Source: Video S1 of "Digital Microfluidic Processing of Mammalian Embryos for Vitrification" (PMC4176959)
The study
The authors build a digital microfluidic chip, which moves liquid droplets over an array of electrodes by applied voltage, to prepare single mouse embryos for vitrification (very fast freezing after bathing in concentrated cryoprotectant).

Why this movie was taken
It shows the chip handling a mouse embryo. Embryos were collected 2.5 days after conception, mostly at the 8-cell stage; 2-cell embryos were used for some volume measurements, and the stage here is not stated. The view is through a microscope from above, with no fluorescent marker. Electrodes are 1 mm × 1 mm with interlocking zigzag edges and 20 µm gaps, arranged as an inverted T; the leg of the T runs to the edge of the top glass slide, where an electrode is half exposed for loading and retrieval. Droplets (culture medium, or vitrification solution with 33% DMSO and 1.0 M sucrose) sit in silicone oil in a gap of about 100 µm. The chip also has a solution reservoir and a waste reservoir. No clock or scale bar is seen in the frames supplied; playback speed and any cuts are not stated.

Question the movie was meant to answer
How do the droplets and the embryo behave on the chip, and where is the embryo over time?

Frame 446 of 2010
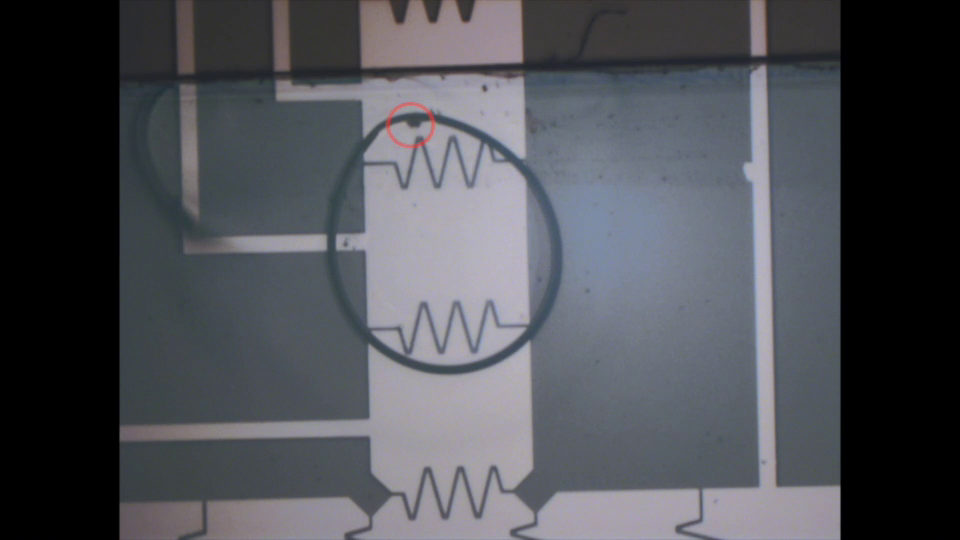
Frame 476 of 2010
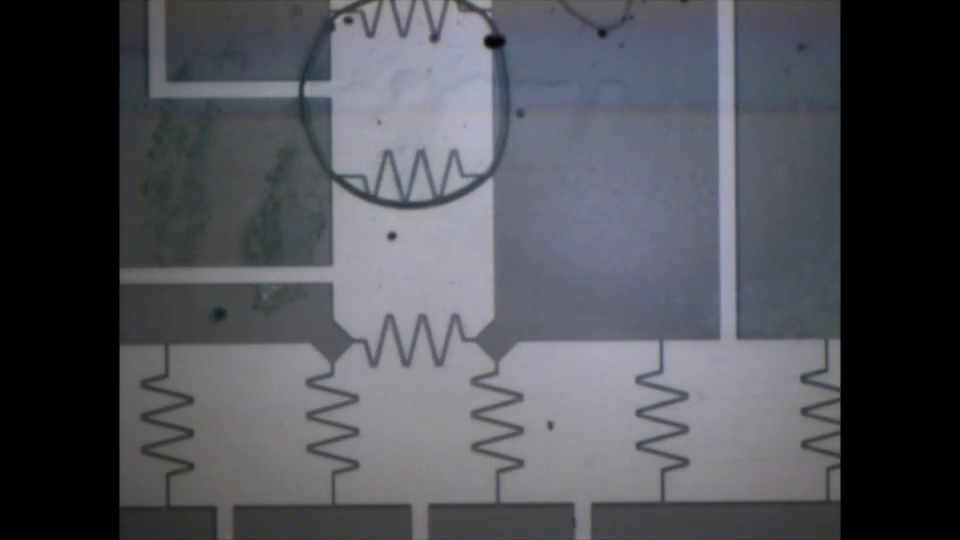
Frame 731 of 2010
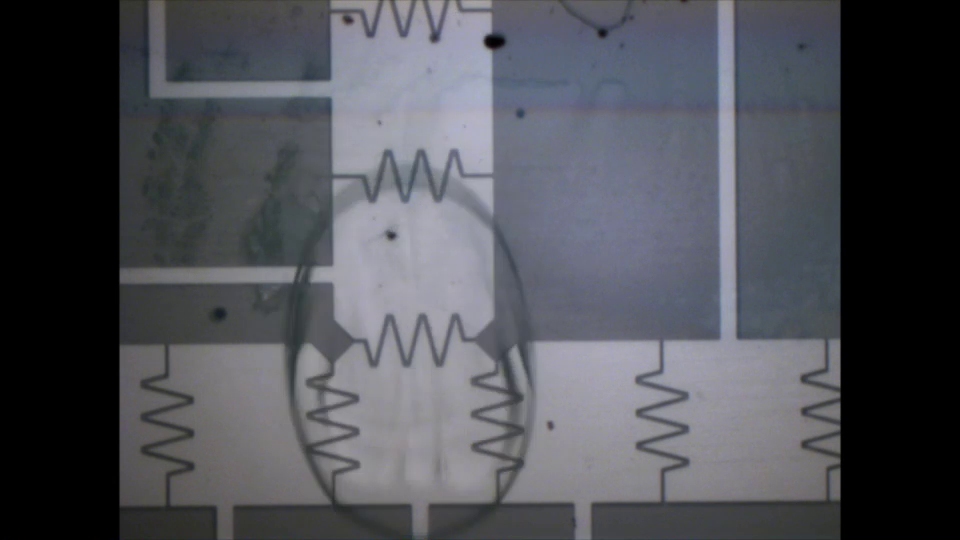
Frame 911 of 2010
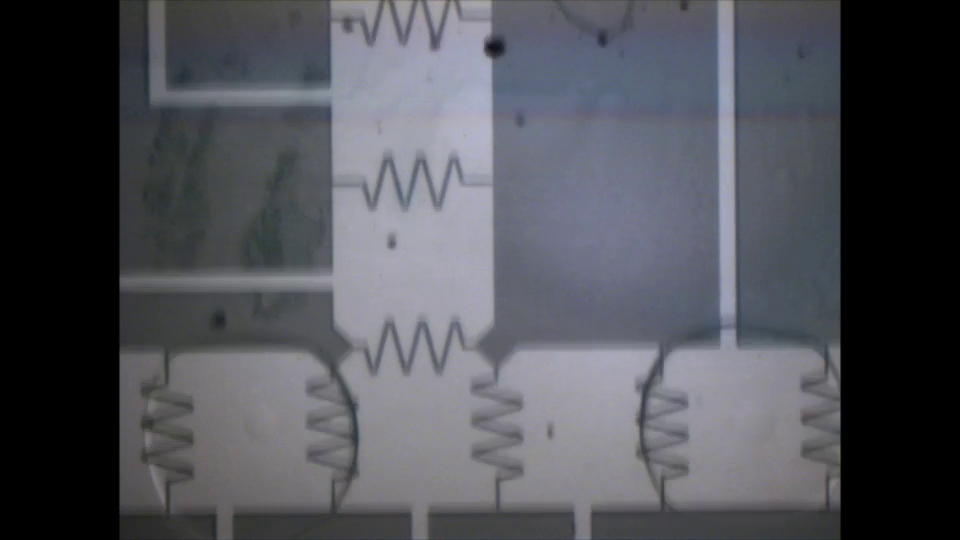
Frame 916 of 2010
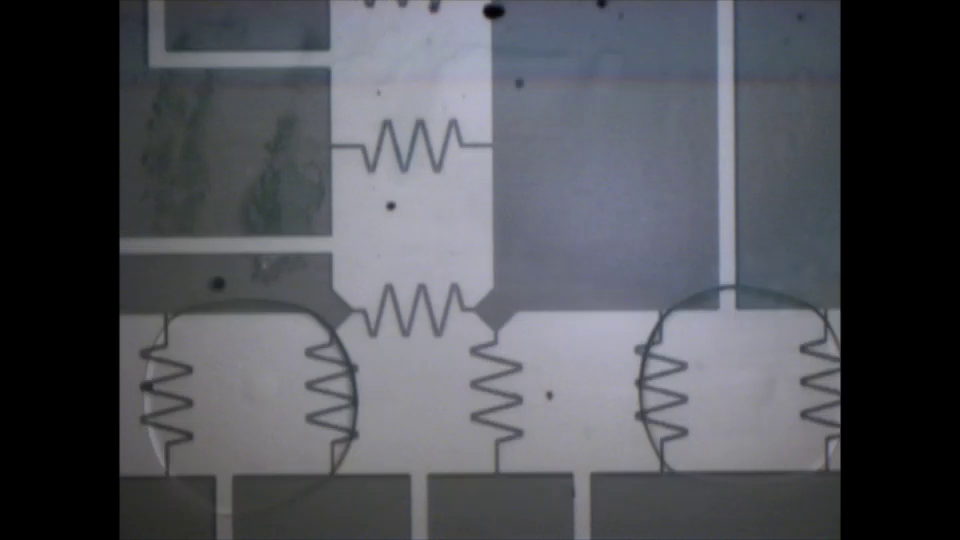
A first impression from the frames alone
The embryo repeatedly rests at the lateral edge of an electrode. Seen: the embryo or its best candidate lies on or within about 0.1 mm of an electrode border at 344 (leg edge), 481-653 (ringed), 1032-1146, 1204-1261, 1341 (crossbar lower edge), 1375-1490 (just beyond that edge), 1547-1641, and 1671-1891 in a separate recording. The position at 402-446, well inside the leg border, is an exception. The notes explain its position by the meniscus, but at 1204-1261 it sits at the leg border away from the droplet outline. Established: the electric field is most uneven at electrode borders, and intact cells in conductive medium at low frequency are often pushed away from strong field. Inference: either the embryo is drawn or held there by field gradients, or weak flow at the border of the driven region parks it there. If the cause is electrical, the embryo's membrane and zona properties help decide its route.

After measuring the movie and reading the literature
Droplet's edge, not electrode, sets embryo's place
In this one movie a mouse embryo stops no more often near electrode edges than its droplet's shape would predict; it stands still inside the droplet, at edges and away from them, until the droplet's own edge pushes it on.

The tests that would settle the cause (neutral beads, fixed embryos, other frequencies, many runs) cannot be run: this is one embryo-handling movie with no companion, and the voltage is not shown.

The first reader saw the embryo stopping at electrode borders. In 7 of 11 poses with a traceable outline it is within 0.1 mm of a lateral border; in 4 it is 0.29-0.48 mm away, and three of those were missing from the list. An embryo lying anywhere along the same outlines would give 3.6 of 11 (p=0.032), or p=0.20 once the two relaxed-droplet poses are removed. When the interlocking zigzag borders are counted too, 8 of 11 are near a border and 7.3 are expected (p=0.44). The chip is so crowded with borders that being near one says little. The poses are not independent, so these p values are guides.

The reader's best point is real: from 1197 to 1209 the embryo stands on the leg border, within 2 um, while the droplet's edge moves up to about 0.35 mm away. But it stands as still where there is no border: at 961-969, 0.28 mm away, and at 793-797, 0.29 mm away, until the droplet's edge arrives and carries it. Of 7 still passages, 4 are within 0.1 mm of a border and 3 are not.

I infer that the moving edge does the pushing and that drag on the plates does the holding. The gap is about 100 um, close to an embryo's width. A driven droplet takes its electrode's outline, which would leave an embryo near a border when the droplet rounds up. An electrical hold is unlikely: my circuit estimate from the paper's drive and coating gives a force at least 20 times below the embryo's submerged weight. Conductivity is assumed, and the field in the oil is not modelled.

Some results go against me. The lateral count is above its null. Between 1253 and 1257 the embryo moved about 0.1 mm outward with the widening droplet. At 329-353 it slid along the meniscus to the leg border, then left as the outline rounded; that happened once and a change of meniscus shape would also do it. Weak rim flow is not excluded.

The paper pictures such positions (Figures 2C, 3A) without comment. PMC4416819, which I opened, states that a mouse embryo in a driven droplet ends at the medium-oil interface and then moves rapidly. Only the standing still after the edge leaves is not described in what I read.

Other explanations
1. Field gradients draw or hold it at the border (about 4%). For: 7 of 11 near lateral borders; one event, 329-353, where it slides along the meniscus to the leg border while the outline is kinked as if powered, then leaves at 357-445 as it rounds. Against: no excess over all borders (p=0.44); stands still at 0.28-0.29 mm twice (793-797, 961-969) with no drift; estimated force at least 20 times below weight.
2. Weak flow at the rim of the driven region parks it (about 12%). For: needs no electrical force; still passages 1197-1209 and 1233-1241 are at borders. Against: 3 of 7 still passages are not. Flow not measured, so not excluded.
3. Chance in a layout crowded with borders: sufficient for the all-border count (29-100% of outline positions lie within 0.1 mm); the lateral count is weakly above it. It explains where, not why it stands still.
4. Wrong object: unlikely for the tracked passages. It is a round body about 60-80 um across at half depth, it moves with droplets, and the authors ring it; dust stays fixed. Weakest identity: 901, on a zigzag tooth, joined by continuity from 849 and to 949.

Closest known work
PMC4416819 (opened): mouse embryo in an electrowetting droplet, 60-68.5 Vrms at 500 Hz. Same: the embryo starts mid-droplet, moves slowly with the fluid, ends at the medium-oil interface after the droplet crosses to the next electrode, and moves rapidly when near it. Differs: other frequency, no cryoprotectant, and the passages read do not describe an embryo standing still on the plates when the edge leaves it. That lag, seen in 7 passages of one embryo, is all that is left as new.
PMC4176959 (source, opened): pictures such positions, does not discuss them.
PMC10764471, PMC9496857 (not opened): automated vitrification; titles and openings only.
Searches in checks found nothing closer. Moving-meniscus particle collection is a recalled lead, unchecked.

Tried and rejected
Automatic outline reading at the embryo's height failed at 1193, 1209, 1249 and 1253 (picked the embryo or noise), so outlines were hand-traced.
A null over the droplet interior (2.4 expected, p=0.004) favours borders but ignores that the embryo is usually at the meniscus.
My first count used lateral borders only and treated 901 as an exception; with zigzags it is not.
Rests at 1341-1489 and 1533-1641 lack a traceable outline and are left out; several are near a border, which could raise the count.
Camera shifts were avoided by tracking within fixed segments.

